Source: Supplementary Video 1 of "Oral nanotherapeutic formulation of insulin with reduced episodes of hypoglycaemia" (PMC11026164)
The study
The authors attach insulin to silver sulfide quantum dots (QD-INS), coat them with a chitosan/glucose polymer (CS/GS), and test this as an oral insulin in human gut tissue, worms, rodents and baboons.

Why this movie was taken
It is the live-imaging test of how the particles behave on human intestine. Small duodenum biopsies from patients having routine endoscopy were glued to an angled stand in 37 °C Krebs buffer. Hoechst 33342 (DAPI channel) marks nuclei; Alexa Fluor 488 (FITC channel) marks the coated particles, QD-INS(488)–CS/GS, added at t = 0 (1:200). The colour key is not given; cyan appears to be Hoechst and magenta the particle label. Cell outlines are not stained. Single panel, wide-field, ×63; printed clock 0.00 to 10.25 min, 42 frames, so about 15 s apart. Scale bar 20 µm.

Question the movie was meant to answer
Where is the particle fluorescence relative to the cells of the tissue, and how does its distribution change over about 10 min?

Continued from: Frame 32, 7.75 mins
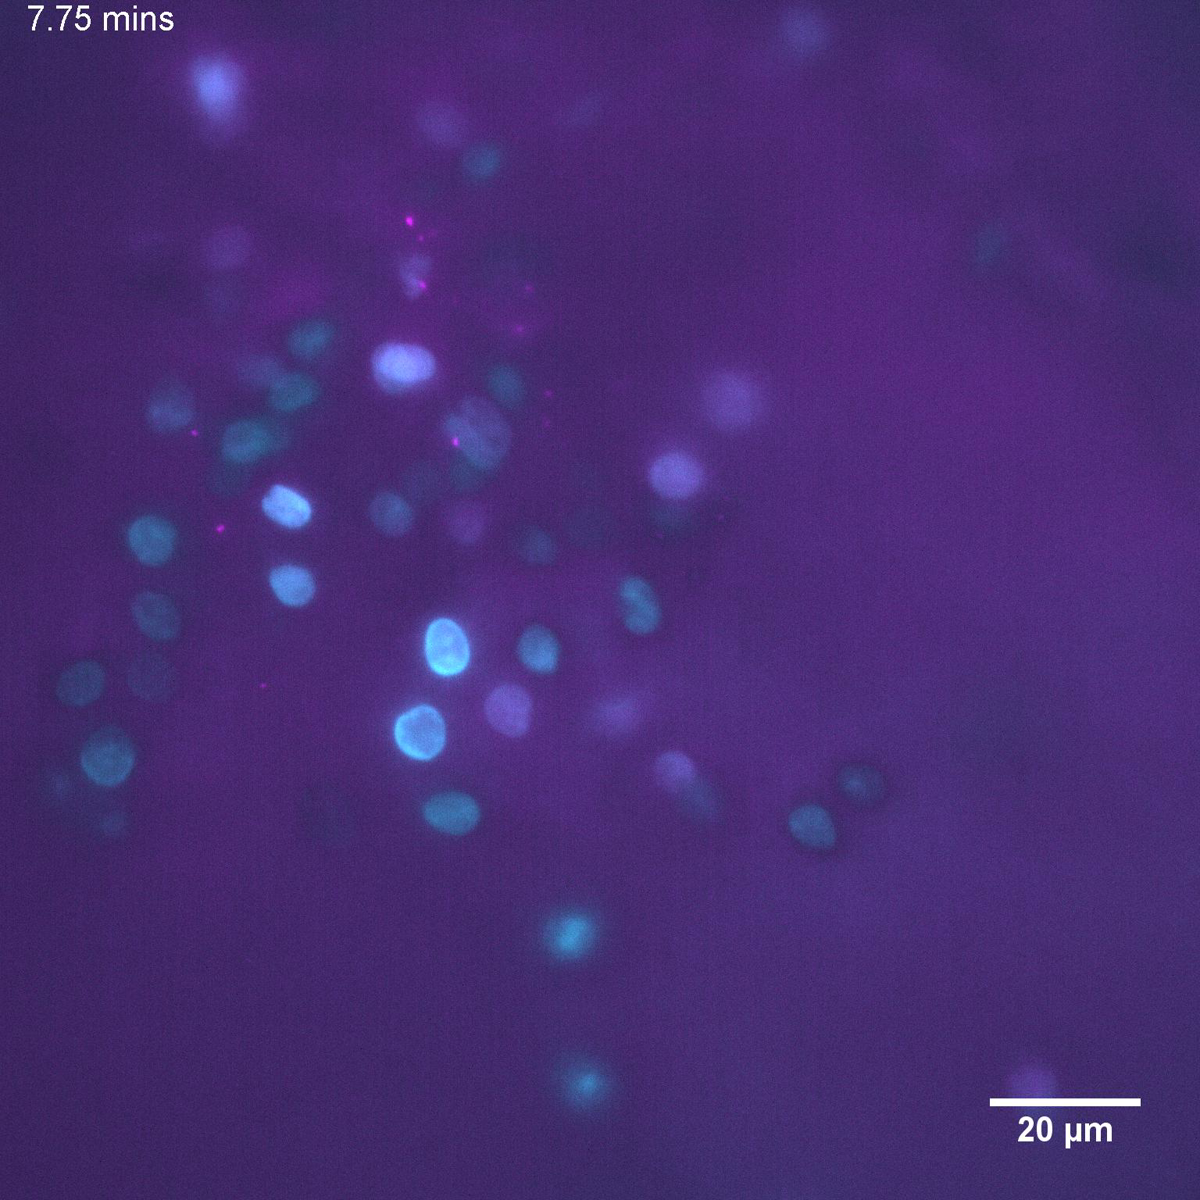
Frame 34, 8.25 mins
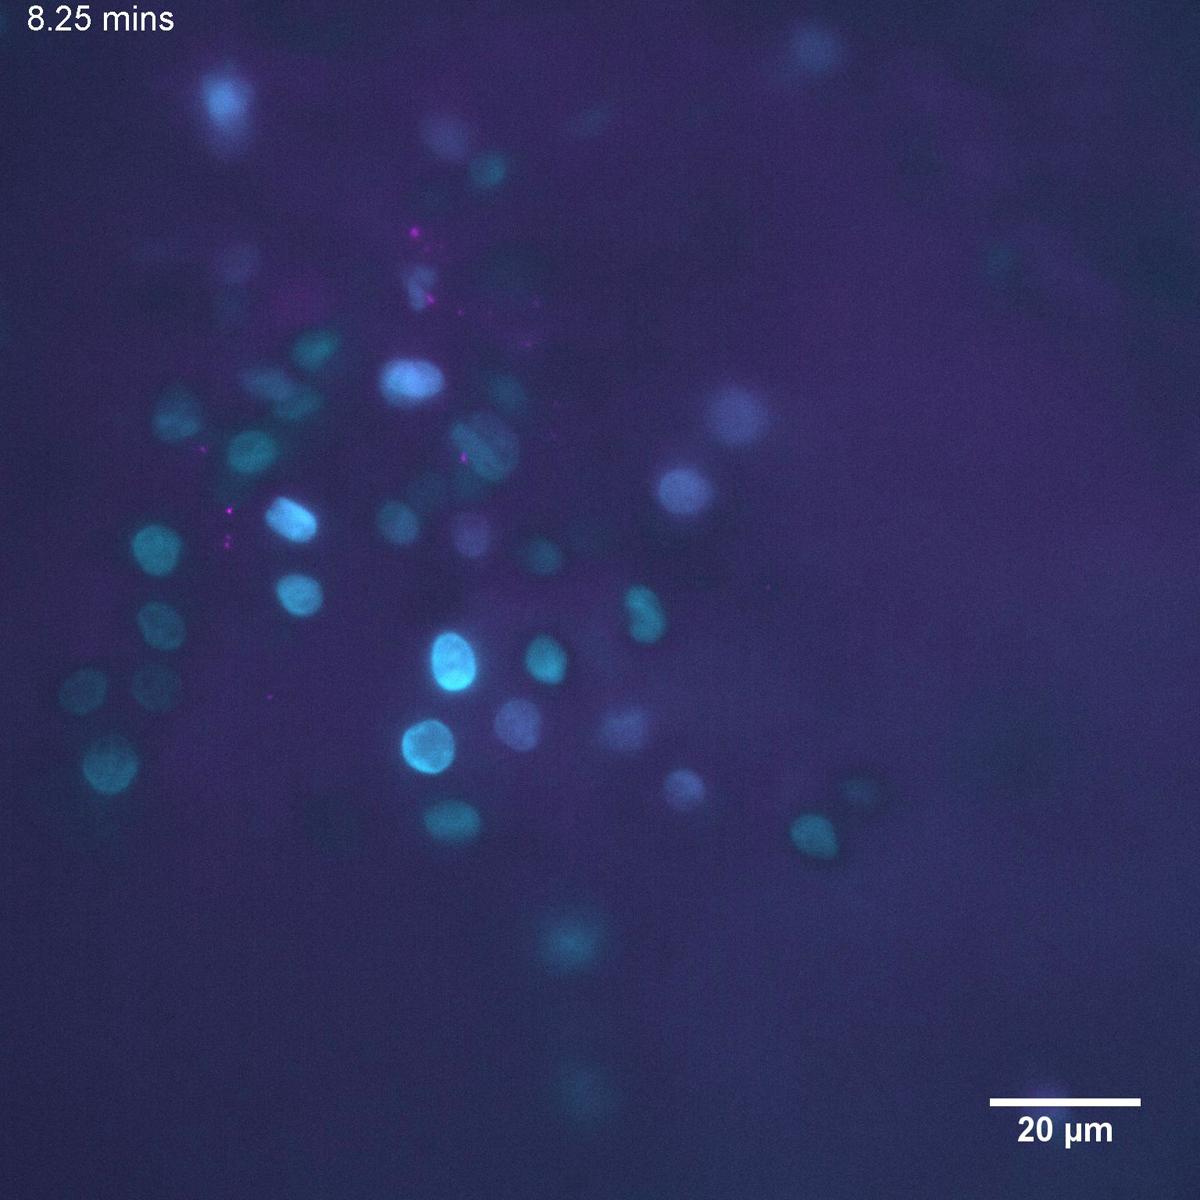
The falling bath signal gives a cleaner test of which cells hold label. Alexa 488 haze drops at 8.00 and again at 8.25. The large nucleus beneath the lobed cell, the two round nuclei beyond the central group, several lower central ones and the upper of the two brightest central nuclei dim with it but stay about 20–70% above their surroundings. The lower bright nucleus keeps a weaker signal with a rim. The flank pair and cluster stay darker than the fluid even in this dim bath, so no label excess is visible in them. This fits dye bound in some leaky cells, although fixed overlying label is possible, and nothing shows fresh uptake.

Specks persist too. Near the flank nuclei, one visible speck becomes a row of three, just over 4 µm long, at 8.00 and nearly 5 µm at 8.25, probably aggregates on a mucus thread that swung into focus, or a new capture. The "large, pale nucleus" at 7.75 now looks like two overlapping nuclei, so which cell carries its speck is uncertain.

Most cells slide back toward the lower cells at 8.00, central ones by 2–2.5 µm and outer ones by about 1 µm or less, while the isolated lower nuclei blur at 8.25.

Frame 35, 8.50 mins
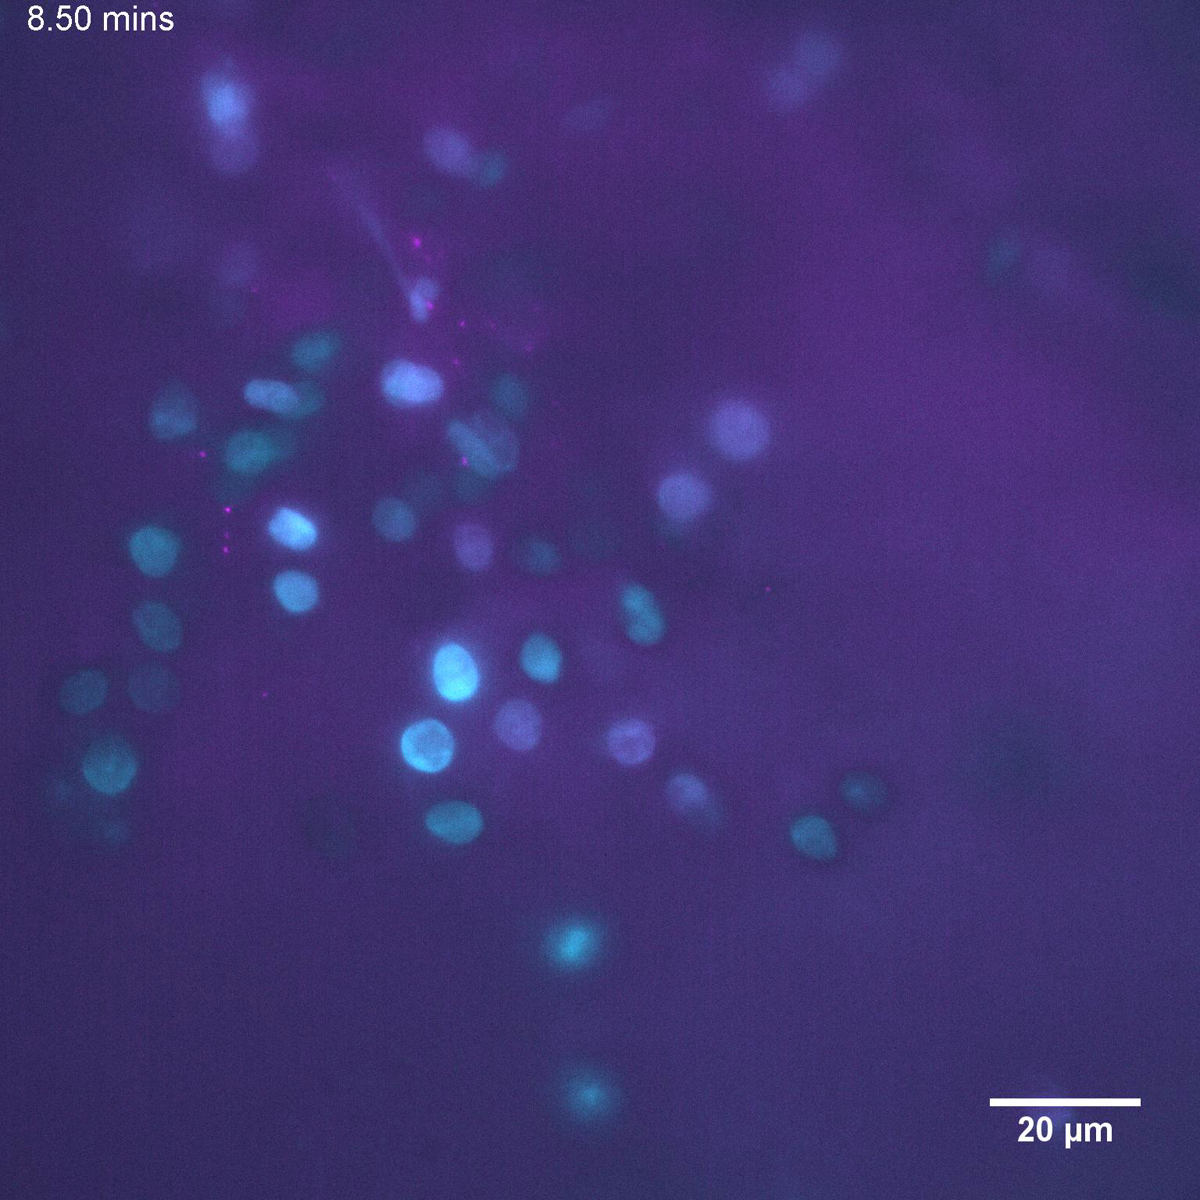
The tissue's attached aggregates and selectively tinted cells persist as the bath label surges back, most strongly in the fluid near the upper tissue edge. Nearly every nucleus brightens in Alexa 488 together within 15 s, so this is a fluctuation in bath, focus or gain rather than sudden uptake. One lower central nucleus resolves a sharp, tinted outline as it comes into focus. Label tied to that cell fits leaky membranes and bound dye better than haze alone, although the rising haze makes this a weak test. The upper of the two brightest central nuclei remains clearly label-positive and the lower one weakly so, whereas the flank pair and cluster stay darker than the fluid.

The row of three specks keeps its place and order while opening to just over 5 µm, supporting aggregates held along a flexible mucus thread. A faint speck appears between the lobed cell and the large tinted nucleus; one frame cannot separate capture from focus.

The lobed cell moves about 1 µm with its specks and again shows its strand, nearly 20 µm long. This repeat supports a lasting attachment, probably extruded DNA, that swings through focus.

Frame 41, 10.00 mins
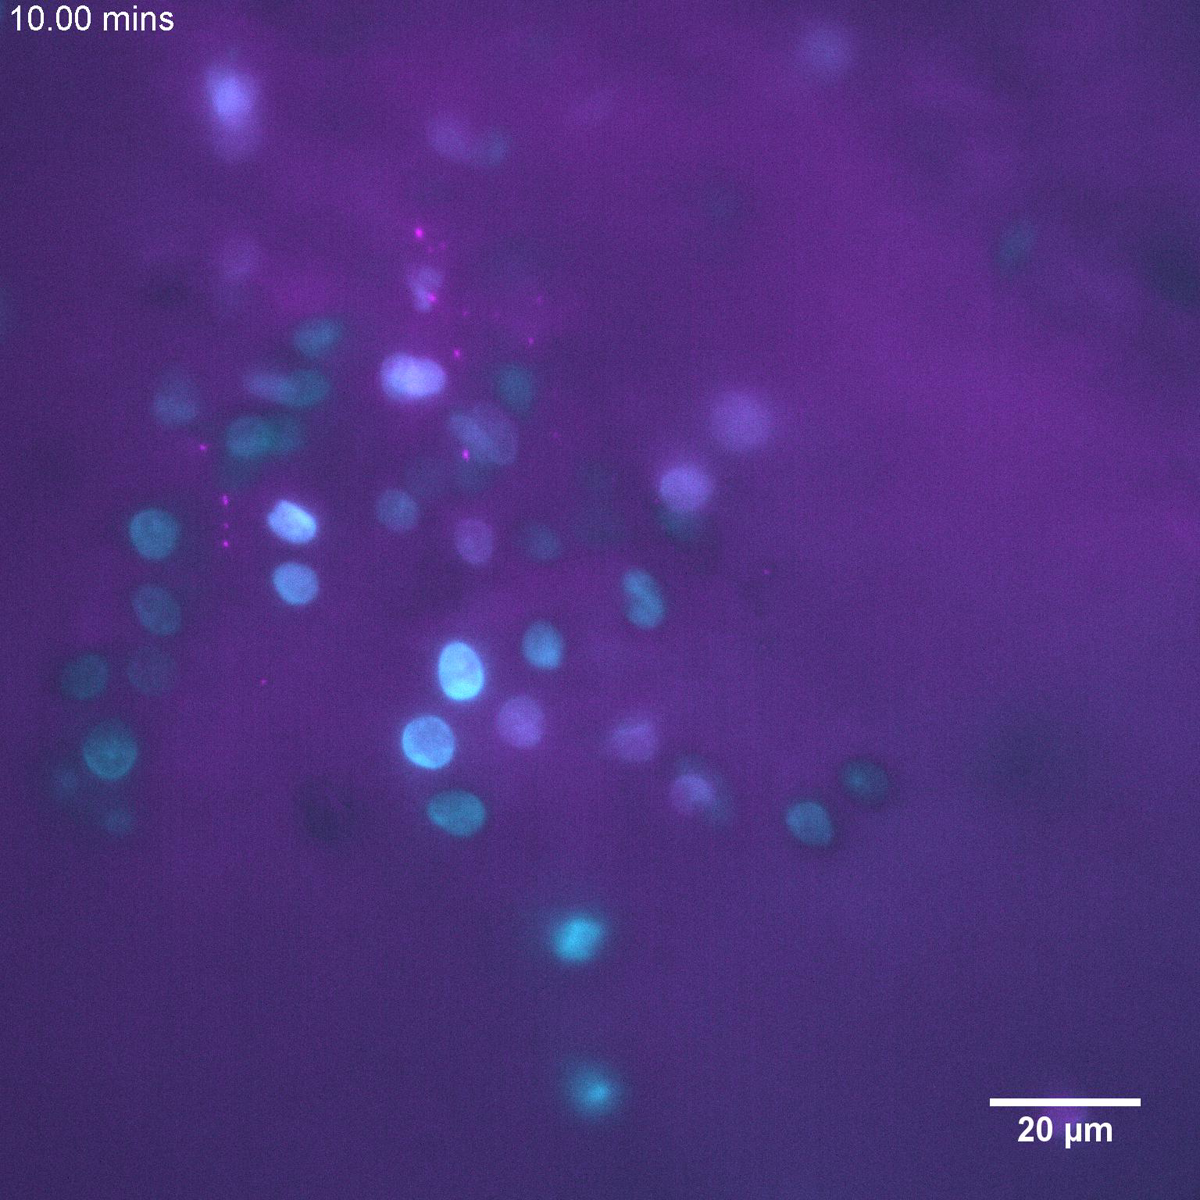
The tissue meets its longest high-label spell of this stretch without a visible wave of uptake. Alexa 488 in the surroundings stays low at 9.00, then rises by 9.50 and remains high, especially near the upper tissue edge. The large nucleus beneath the lobed cell, the two round nuclei beyond the central group and the upper of the two brightest central nuclei follow it and keep roughly the same proportion to their surroundings. Their tint is probably part overlying light, part loosely bound dye; label trapped by endocytosis should not track the bath so closely.

The outer cells appear as shadows. The flank pair, the cluster, one lower central cell and the isolated lower cells are all darker than the fluid, nuclei included, as expected if these cells now displace or exclude particles. The first three groups have stayed in Hoechst focus, so focus alone does not remove their label.

The faint speck of 8.50 between the lobed cell and the large tinted nucleus is still there and brighter, favouring an attached aggregate, and the row of three holds its order at about 5.5 µm. The lobed cell's strand drops out of view again. No cytoplasm fills with puncta, and no junctional lines form.

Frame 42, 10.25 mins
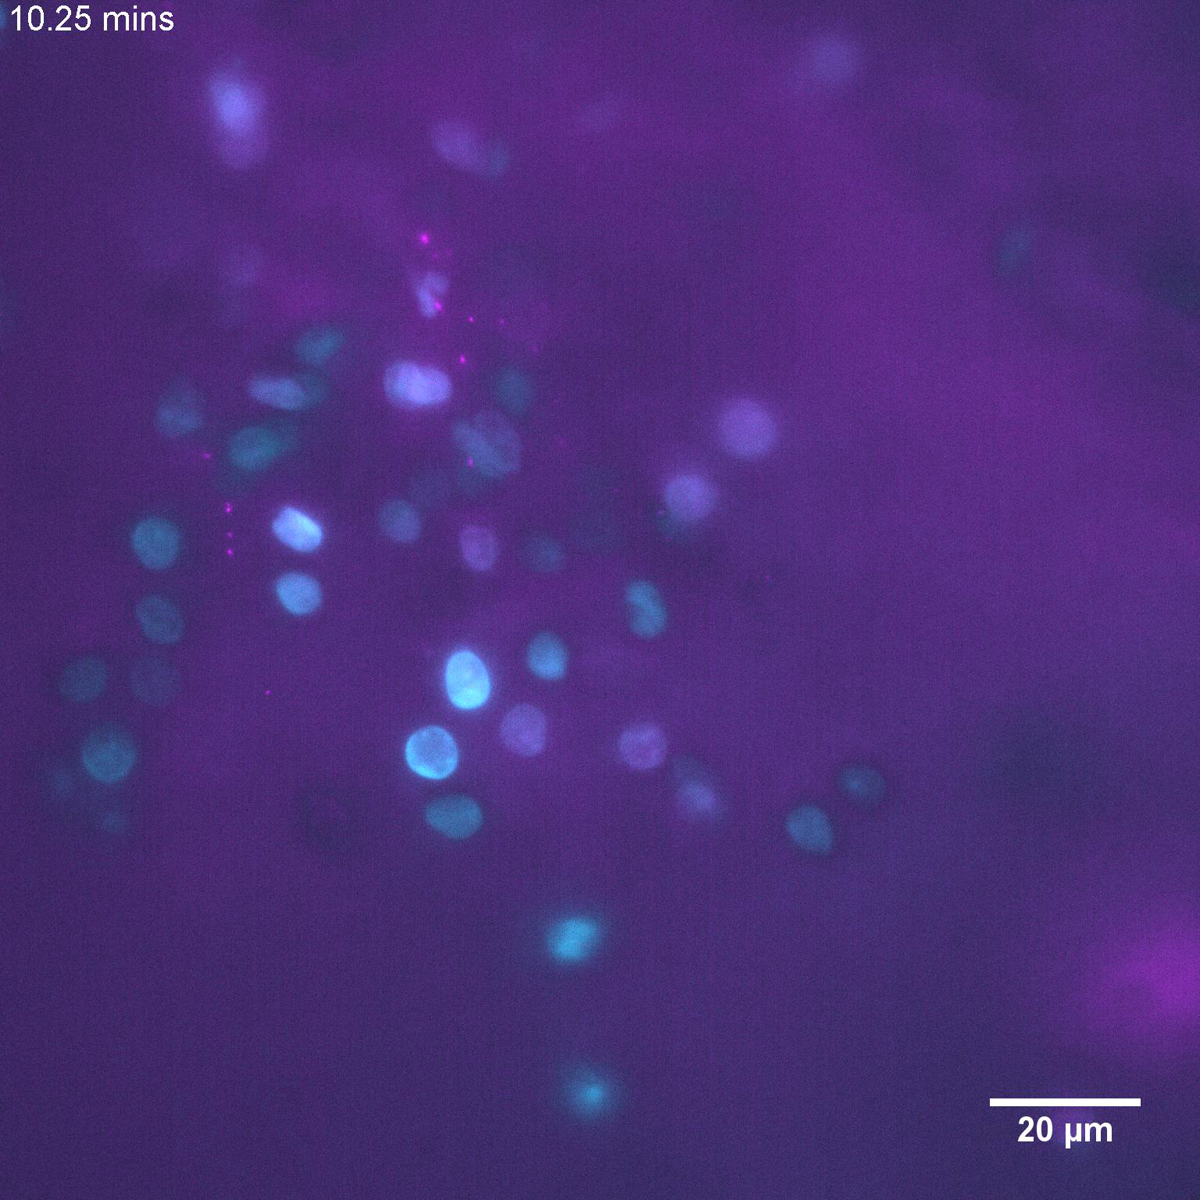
The tissue ends the recording with particle label in the bath, in attached aggregates, and as a tint on many central nuclei, possibly leaky cells binding dye. A blurred, label-rich mass about 15–19 µm across within the field appears beyond the flank pair within 15 s. It has no visible Hoechst nucleus, so it is probably particle-laden mucus or debris drifting in above or below focus. Such clumps could explain some earlier haze surges, making a pure gain change less necessary.

Elsewhere the haze eases slightly. One lower central nucleus sharpens yet keeps its tint, favouring label tied to that cell. The upper of the two brightest central nuclei stays well above its surroundings and the lower one weakly so, while the flank pair, tinted early on, stays dark. The row of three specks travels about 1 µm with its neighbours, supporting tethering. The isolated speck seen from 0.25 still keeps its place beside the same central nuclei, so this aggregate has been held for ten minutes.

Over ten minutes, attached aggregates become more numerous, but no puncta-filled cytoplasm or junctional lines appear. With no membrane stain and wide-field light, uptake is neither shown nor excluded.

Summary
Duodenal epithelium normally excludes swallowed proteins using mucus, cell membranes and tight junctions; chitosan is known to stick to mucus and transiently open those junctions (PMC9183037). Here the particle label began as a bath that masked the tissue (0.00) and fell steeply by 0.50. It then fluctuated over fluid and cells together (0.75, 1.50, 3.25, 8.50), which suits uneven mixing, drifting clumps, focus or gain better than uptake.

The cells behaved as two groups that slid differently, probably two layers, and their label changed group by group. The outer cells (flank pair, cluster, isolated lower cells) were shadows at 0.25, became label-positive from 0.50, peaked at 2.25 at up to twice the surrounding brightness, faded to background by 5.50 and ended as shadows (7.75–10.25). Most central nuclei began label-positive, dipped to or below background at 3.25, and stayed positive from 4.50, including one of the two brightest, whose label strong Hoechst hides in the overlay. Such shared, reversible changes fit weakly bound dye, out-of-focus light or changing depth better than endocytosis. The most lasting change was more visible aggregates: one or two early specks became about ten, including a group around the lobed cell (5.50–6.25) and a row of three near the flank nuclei (8.00–10.25). They moved with the tissue, so they are probably held by mucus, debris or cell surfaces.

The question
The movie answers this partly. Most label lies in the surrounding fluid or overlying haze, with discrete aggregates beside nuclei and a nuclear tint that switches between cell groups. Over ten minutes the bath label falls and fluctuates (0.00, 1.50, 3.50), while attached specks become more numerous (6.25, 10.25), although focus changes inflate or hide some, notably at 4.50. Shadows at the flank (0.25, 7.75, 10.25) suggest exclusion at those times, but the same cells were label-positive at 2.00–4.00, so exclusion was not constant. No cytoplasm visibly fills with puncta and no junction-like lines appear. Without outlined membranes, optical sectioning or a particle-free control, the movie cannot separate surface binding, endocytosis and passage between cells, nor show transport of insulin.

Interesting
1. The lobed nucleus carries a Hoechst-positive strand from the start that comes and goes with focus (0.00–1.00, 3.75, 4.50, 8.50), and specks gather nearby. It may be a granulocyte or dying cell extruding DNA, which positively charged chitosan could bind, yet no distinct label line follows the strand. Confidence: moderate for a lasting strand, low for identity. Test: neutrophil-elastase and citrullinated-histone staining, with DNase.

2. Label in two cell groups rises, falls and inverts in step, and the same grouping appears in how they slide. Depth and local bath may set the tint, or an exposed layer may take up and lose freed dye; in other work, free dye spread through whole cells while particle-bound dye stayed in vesicles (PMC3188558). Confidence: high that the groups differ, low on cause. Test: a far-red viability dye, free Alexa 488 and unlabelled-particle controls, confocal stacks, and silver mapping by electron microscopy.

3. Specks near the flank nuclei line up and keep their order from 8.00 to 10.25 while the row opens from just over 4 to about 5.6 µm. A flexible mucus thread being stretched could hold aggregates outside cells. Confidence: moderate for tethering, low for mucus. Test: lectin or MUC2 labelling, mucolytic treatment and three-dimensional particle tracking.

